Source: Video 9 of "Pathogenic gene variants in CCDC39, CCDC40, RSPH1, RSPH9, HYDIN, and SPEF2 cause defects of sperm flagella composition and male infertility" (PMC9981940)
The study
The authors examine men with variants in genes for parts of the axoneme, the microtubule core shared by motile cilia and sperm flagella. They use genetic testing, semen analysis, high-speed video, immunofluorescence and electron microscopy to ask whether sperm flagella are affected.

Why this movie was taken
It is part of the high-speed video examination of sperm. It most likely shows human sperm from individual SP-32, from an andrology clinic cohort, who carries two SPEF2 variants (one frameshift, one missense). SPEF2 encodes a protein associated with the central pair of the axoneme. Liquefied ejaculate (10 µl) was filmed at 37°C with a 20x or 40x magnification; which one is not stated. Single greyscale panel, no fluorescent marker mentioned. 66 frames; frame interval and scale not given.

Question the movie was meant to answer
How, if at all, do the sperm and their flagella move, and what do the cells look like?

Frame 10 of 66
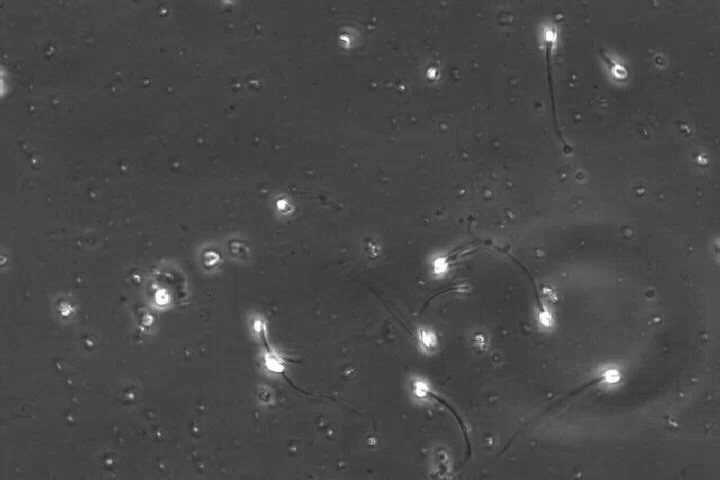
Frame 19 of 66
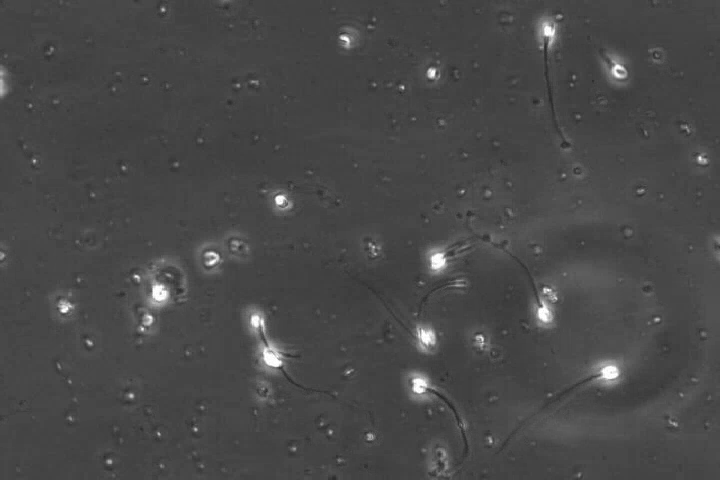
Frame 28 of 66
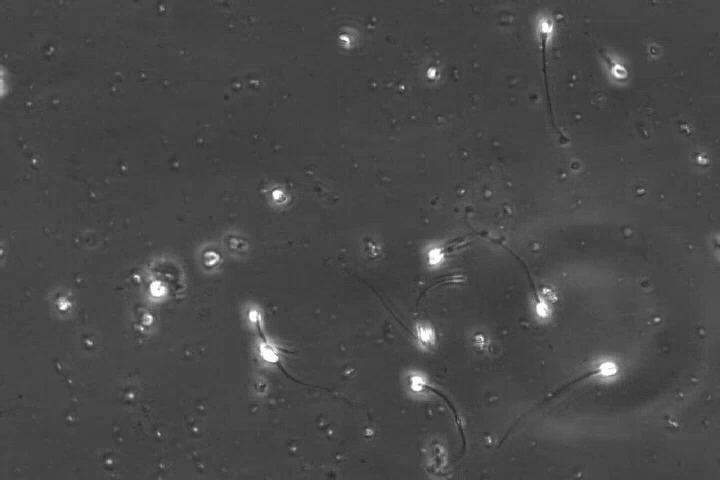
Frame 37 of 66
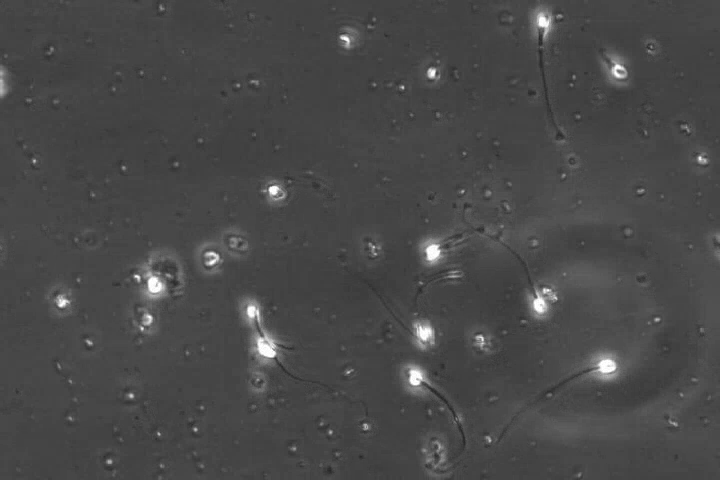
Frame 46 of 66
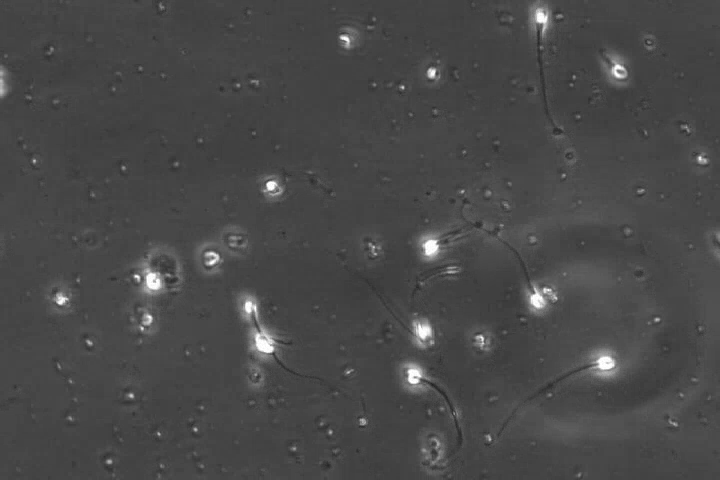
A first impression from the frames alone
One flagellum bends rhythmically with no net propulsion, while the other long tails are carried passively. Seen: the front tail bows and flattens about every five frames, with the head and distal tail moving the opposite way, and the cell gains nothing on its drifting neighbours. Known: the central pair and radial spokes help turn dynein sliding into a travelling bend. Inference: in this cell dynein power and switching survive, but bend growth or propagation fails, so it behaves like a small oscillator near the base. Weak central-pair control with some remaining SPEF2 function could do this. Drag from the round body at its tail, low ATP or a dying cell could also contribute. It is the clearest sign that not every motionless-looking sperm here is dead.

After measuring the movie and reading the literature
A non-swimming sperm still makes tiny tail beats
In a semen video, probably from an infertile man with variants in a sperm-tail gene, one of ten tracked sperm goes nowhere yet makes very small back-and-forth bends of its tail about every four to five frames, while the other nine show no such rhythm.

What cannot be decided comes first: this movie has no viability or energy test, no known frame interval and no free normal sperm filmed the same way. Why the cell moves weakly is untested.

What is seen is real but small. Of ten tracked heads, one jitters by 0.56 px rms along one axis at about 0.19 cycles per frame; the other nine jitter by 0.10-0.27 px at slow, drift-like frequencies. Its tail moves 0.73 px rms near the base, 0.35 px at mid-length and 0.57 px further out. Front and distal tail oppose each other (r = -0.91), and the head opposes the front tail (r = -0.86). Motion maps in this band outline this sperm and no other.

Several measurements weaken a simple story. The rhythm is loose, with intervals of two to seven frames. Rigid rocking accounts for 65% of the variance here and 61% in a passive neighbour, so that fraction proves nothing; what differs is the absolute leftover, 0.31 against 0.16 px, with a single control tail. A round body at the tail drifts at the same velocity and has a faint 0.20 peak, which suggests attachment. Two nearby specks have some power in the band, the one tested being uncorrelated with the tail (r = -0.18).

I still favour weak active bending of a living cell, because head and adjacent tail move oppositely and no other head has this rhythm. The first reader's mechanism is not supported as stated: the distal tail moves nearly as much as the front, and phase slides through half a cycle along the tail. This is a weak mixed wave, and undersampling leaves its direction and true frequency open.

SPEF2 loss is a candidate cause. The paper shows SPEF2 absent or severely reduced in this man's sperm, 1% progressive motility and 65% vitality. Against it stand the count of one in ten, no such cell detected in the other SPEF2 movie, possible debris load, and an identity inferred from file order. Three tails in the HYDIN movie bend in small opposed segments, but they were picked after the fact and lack a still-tail control. Video 1 beats vigorously, head jitter 3.2 px by a like measure.

The paper already calls these sperm dysmotile and cites this video. Flagella that 'just vibrate' are published for a mouse radial-spoke truncation. What remains is a phase trace of one sperm: an ordinary example, worth repeating at a known frame rate.

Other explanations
(1) Load: the tail end lies at a round body with the same drift velocity (-0.21,-0.38) and a weak 0.20 peak (rms 0.11-0.18 px, r 0.20 / -0.27 with the tail). Attachment is likely and could cut amplitude or progress; ~0.3 as main cause of the weak beat. (2) Low ATP or dying cell: twitching in place also occurs in ordinary semen (established knowledge); untested, ~0.2. (3) Rigid rocking in flow: explains 65% of variance and can give opposed front and back tail, but not the opposition of head and adjacent tail; the residual is 0.31 vs 0.16 px and no other head has the rhythm; ~0.1. (4) Codec, stage shake or tracking error: no five-frame cycle in frame differences, other heads lack the peak, head-region template tracking agrees (rms 0.50 px, r -0.80); ~0.04. (5) Head roll or focus change with the beat: brightness r 0.60, area r -0.19; may accompany the motion, does not explain the tail. (6) Large beat aliased to look small: aliasing alters frequency, not excursion; ~0.03.

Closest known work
Nearest for this sample: PMC9981940 (opened, source): calls these sperm dysmotile; no waveform in the passages read. Nearest for the movement: PMC10721216 (opened, passages): mouse Lrrc23 radial-spoke truncation, flagella 'just vibrate but do not beat normally'; same kind of weak movement, different gene and species, many cells at 200 fps. PMC7256033 (opened, passages): review, HYDIN sperm 'rigid/immotile', SPEF2 men with absent central pair. PMC9889981 (opened, passages): HYDIN men, 14-17% motility, SPEF2 reduced. PMC7378221 (opened, passages): mouse Spef2/Cfap221/Cfap54 genetics. PMC2048497 (search opening only): Hydin loss in trypanosomes. Left as new: only a displacement and phase trace of one sperm.

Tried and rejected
Clean periodicity: rejected. Rigid-body variance fraction as a discriminator: rejected, 65% vs 61%. 'Adjacent debris does not share the rhythm', in my first draft: withdrawn, the round body has a weak peak. Head roll as sole cause: area does not follow the tail, brightness partly does. Right sperm's tail trace: mid-part unusable, low contrast. Two intended still controls in Video 7 missed a tail, so they give background only. Speck tracking is mixed: many stationary, some tracks jump. Micrometres and Hz not given: scale and frame interval unknown.

